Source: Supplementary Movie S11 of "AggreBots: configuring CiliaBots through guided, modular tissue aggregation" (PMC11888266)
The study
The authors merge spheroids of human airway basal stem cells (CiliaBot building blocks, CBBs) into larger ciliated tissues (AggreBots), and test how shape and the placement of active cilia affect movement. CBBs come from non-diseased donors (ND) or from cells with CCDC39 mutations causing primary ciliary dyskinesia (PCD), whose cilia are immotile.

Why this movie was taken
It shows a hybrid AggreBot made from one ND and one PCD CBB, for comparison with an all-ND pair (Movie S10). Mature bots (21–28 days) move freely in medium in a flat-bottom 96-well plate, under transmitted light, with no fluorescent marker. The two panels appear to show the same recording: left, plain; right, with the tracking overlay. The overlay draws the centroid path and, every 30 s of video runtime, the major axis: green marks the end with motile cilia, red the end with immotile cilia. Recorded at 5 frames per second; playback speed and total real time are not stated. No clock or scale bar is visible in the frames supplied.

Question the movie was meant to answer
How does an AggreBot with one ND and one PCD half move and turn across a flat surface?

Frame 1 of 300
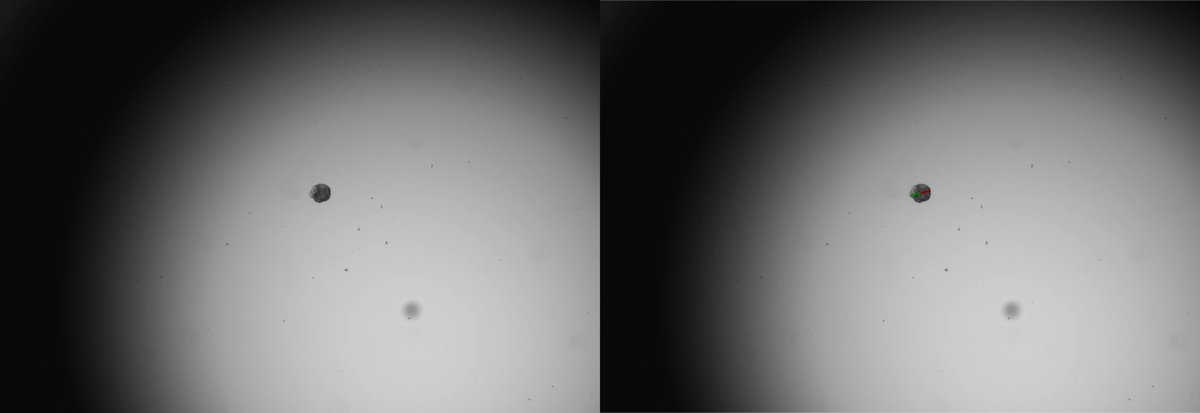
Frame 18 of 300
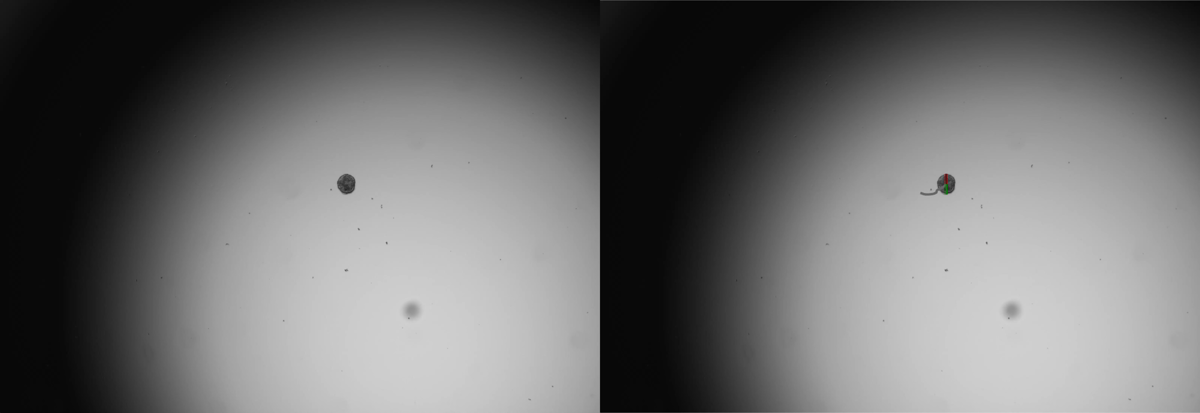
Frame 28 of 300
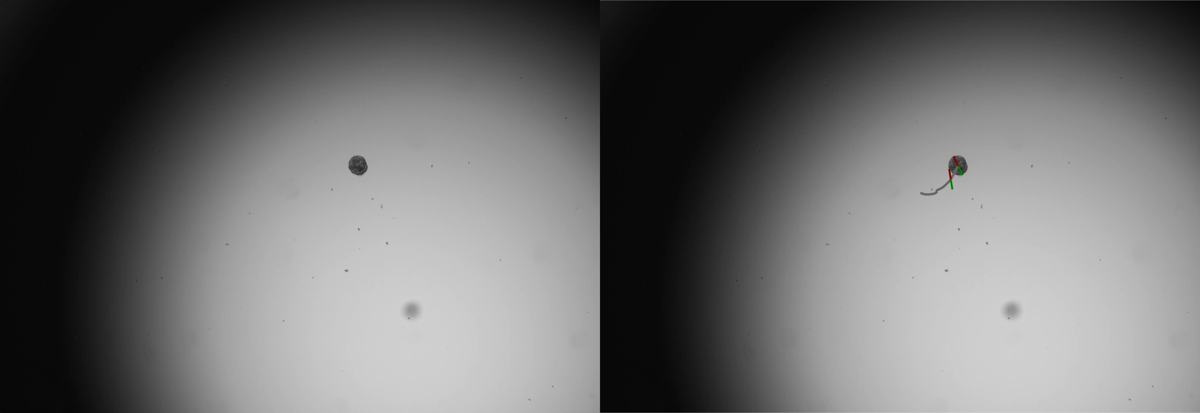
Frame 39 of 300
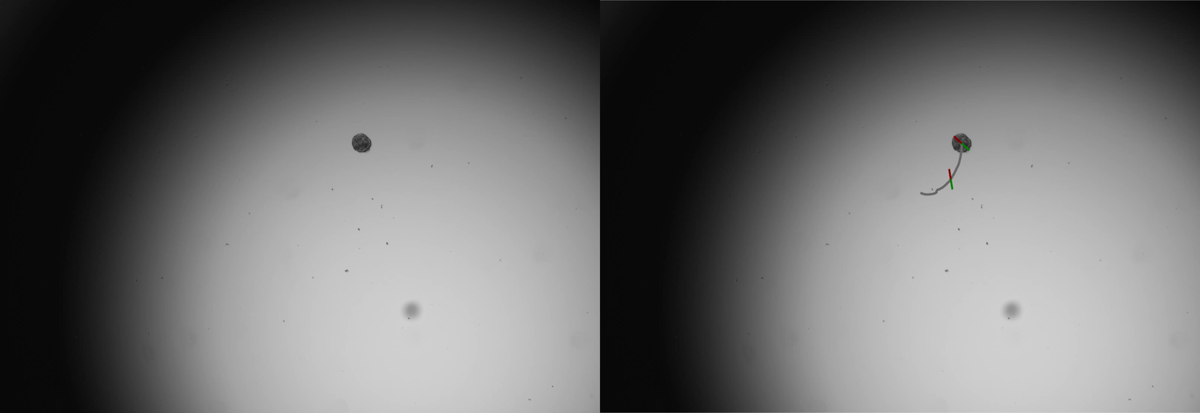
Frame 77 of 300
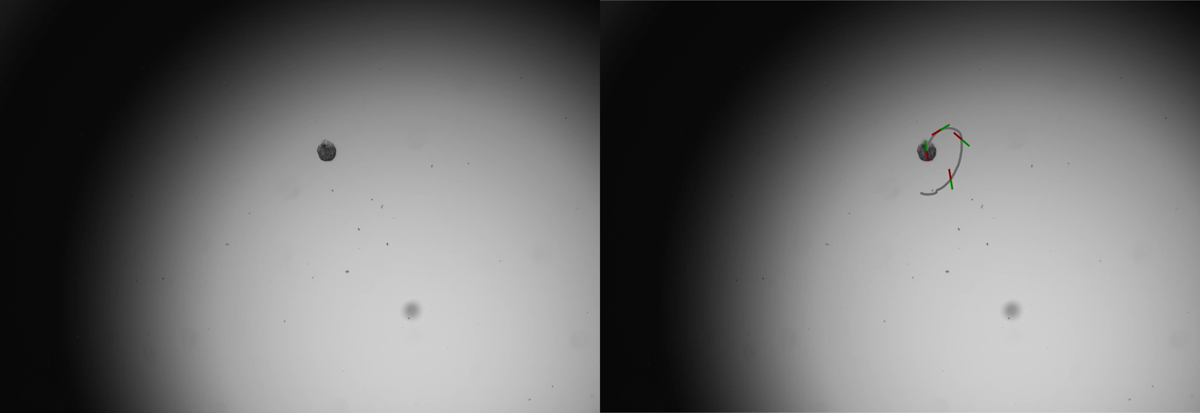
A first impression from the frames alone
Two swimming postures with different gait; the bump-hidden one is fast even against the later drift. Seen: the bump vanishes between frames 12 and 13 and returns at about 40-50. While it is hidden the bot is fast, turns about half as quickly, and travels with the PCD end about 45 degrees off its heading. New point: during much of this stretch it moves opposite to the direction in which later loops drift, and at similar headings later (near 190-205) it is at its slowest. If the outside push was already present, the propulsion difference between postures is larger than raw speed suggests. Inference: the same cilia give different net force and torque when the body tips relative to the floor, so one bot can have two discrete gaits. Folding of the bump under the body or a temporary change in beating are alternatives.

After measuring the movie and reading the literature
Tissue robot changes look and gait once
Once in this film, for about 30 frames, a half-paralysed ball of human airway tissue hides its pale bump, as if tipped, and swims about 40% faster while turning about half as quickly, before going back to its usual tight loops.

What could not be tested comes first. The film has no depth view and does not resolve cilia, so neither tilt nor unchanged beating can be checked. The change happens once, in one bot; it does not recur in the later laps, and a joint speed-turning test that finds it here finds nothing in five other movies.

What is seen is nevertheless clear. This half-motile airway tissue normally makes tight anticlockwise loops with a pale bump trailing. Between frames 12 and 13 the bump almost vanishes; it comes back gradually at about 42-48. The loss is the largest image change in the film after in-plane rotation is removed. While the bump is hidden the bot moves at 2.06 px/frame and turns 2.6 degrees/frame. At the same body angle, three of three later laps give 1.36-1.50 px/frame and 4.9-5.5 degrees/frame. The ordinary gait is present before the episode too.

The first reader's drift point mostly holds. Removing the later drift leaves 2.1-2.2 px/frame for the episode against 1.4-1.6 elsewhere. One floating speck was already moving down and right from frame 1. Its flow roughly cancels along the bot's heading at first and opposes the bot clearly from about frame 20. The reported 45-degree slip is in the overlay, but part comes from the overlay's axis; the image gives a change of about 4-13 degrees.

The likeliest cause is a modest tip of the whole body, changing the net force and torque from the same cilia. Tissue away from the bump differs from later laps at matched angle (0.79-0.84, against 0.94-0.96 between laps). Against this, the match at the switch itself stays at 0.86, ordinary laps show changes as large when the angle to the light changes, and image jumps at frames 220 and 283, similar to the one at 43, bring no gait change. Lower floor drag, folding of the bump, altered beating, or a trigger from a floor speck that emerges at frame 14 remain possible.

'Two discrete gaits' is therefore not established; one excursion with a changed gait is. The source paper appears to plot this path in Fig. 5A(ii) but averages over it and does not mention posture in the passages read. Anthrobot work, the nearest I opened, reports changes of movement type within single bots. What is left as new is one case tied to a visible change of posture.

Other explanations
(a) Lift or lower floor drag without much tilt (about 15%): would raise speed, but should not by itself halve turning; may accompany a tip. Untested.
(b) Bump folds under or retracts, body not tipped (about 10%): predicts unchanged tissue elsewhere; it differs at matched angle, though light-dependent changes in ordinary laps are as large.
(c) Primary change in beating (about 7%): cilia not resolved; gives no reason for the abrupt bump loss. Untested.
(d) Release from, or knock by, floor debris (about 5% as full cause, plausible as trigger): a speck emerges from under the bot at frame 14 and then stays on the floor. I did not count later crossings, so this is untested; specks lie close to the bot in later laps without a switch.
(e) Current or artefact (about 3%): drift subtraction enlarges the effect; no background shift at 10-15; lighting darkens the bump at the same lab angle in later laps, but there the bot is slow.

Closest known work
Nearest: PMC10811512 (opened, passages), Anthrobots: the same kind of human airway cilia-driven bot, 30-s periods classed as circular, linear, curvilinear or eclectic, with transitions within bots (circular persistence 92%; circular-linear change 0.2-0.3%). Same: a bot can change movement type. Left as new: one case in which the change coincides with a visible change of posture, with drift removed.
PMC12467051 (opened): published AggreBot paper; differences between bots.
PMC12376695 (opened, passages): Anthrobot life cycle; no posture-linked gait in the passages returned.
PMC8031381 (abstract opening only): model of gait switching by cilia synchronization. PMC12910435, PMC13472329 (abstract openings only): Janus swimmer orientation near walls; physical analogues.

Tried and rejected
Current as cause of the early speed: rejected. Splice or stage jump at 12-13: rejected. Lighting-dependent bump visibility: real, but does not explain the episode's gait. Large re-aiming of thrust: not supported. Same joint signature in other movies: none of five, main movie as positive control. Earlier wording of mine withdrawn: that crossings of debris had been tested, and that 43-44 is a uniquely large image jump. Eight literature searches found no posture-linked gait in a ciliated biobot; that is a limited search.

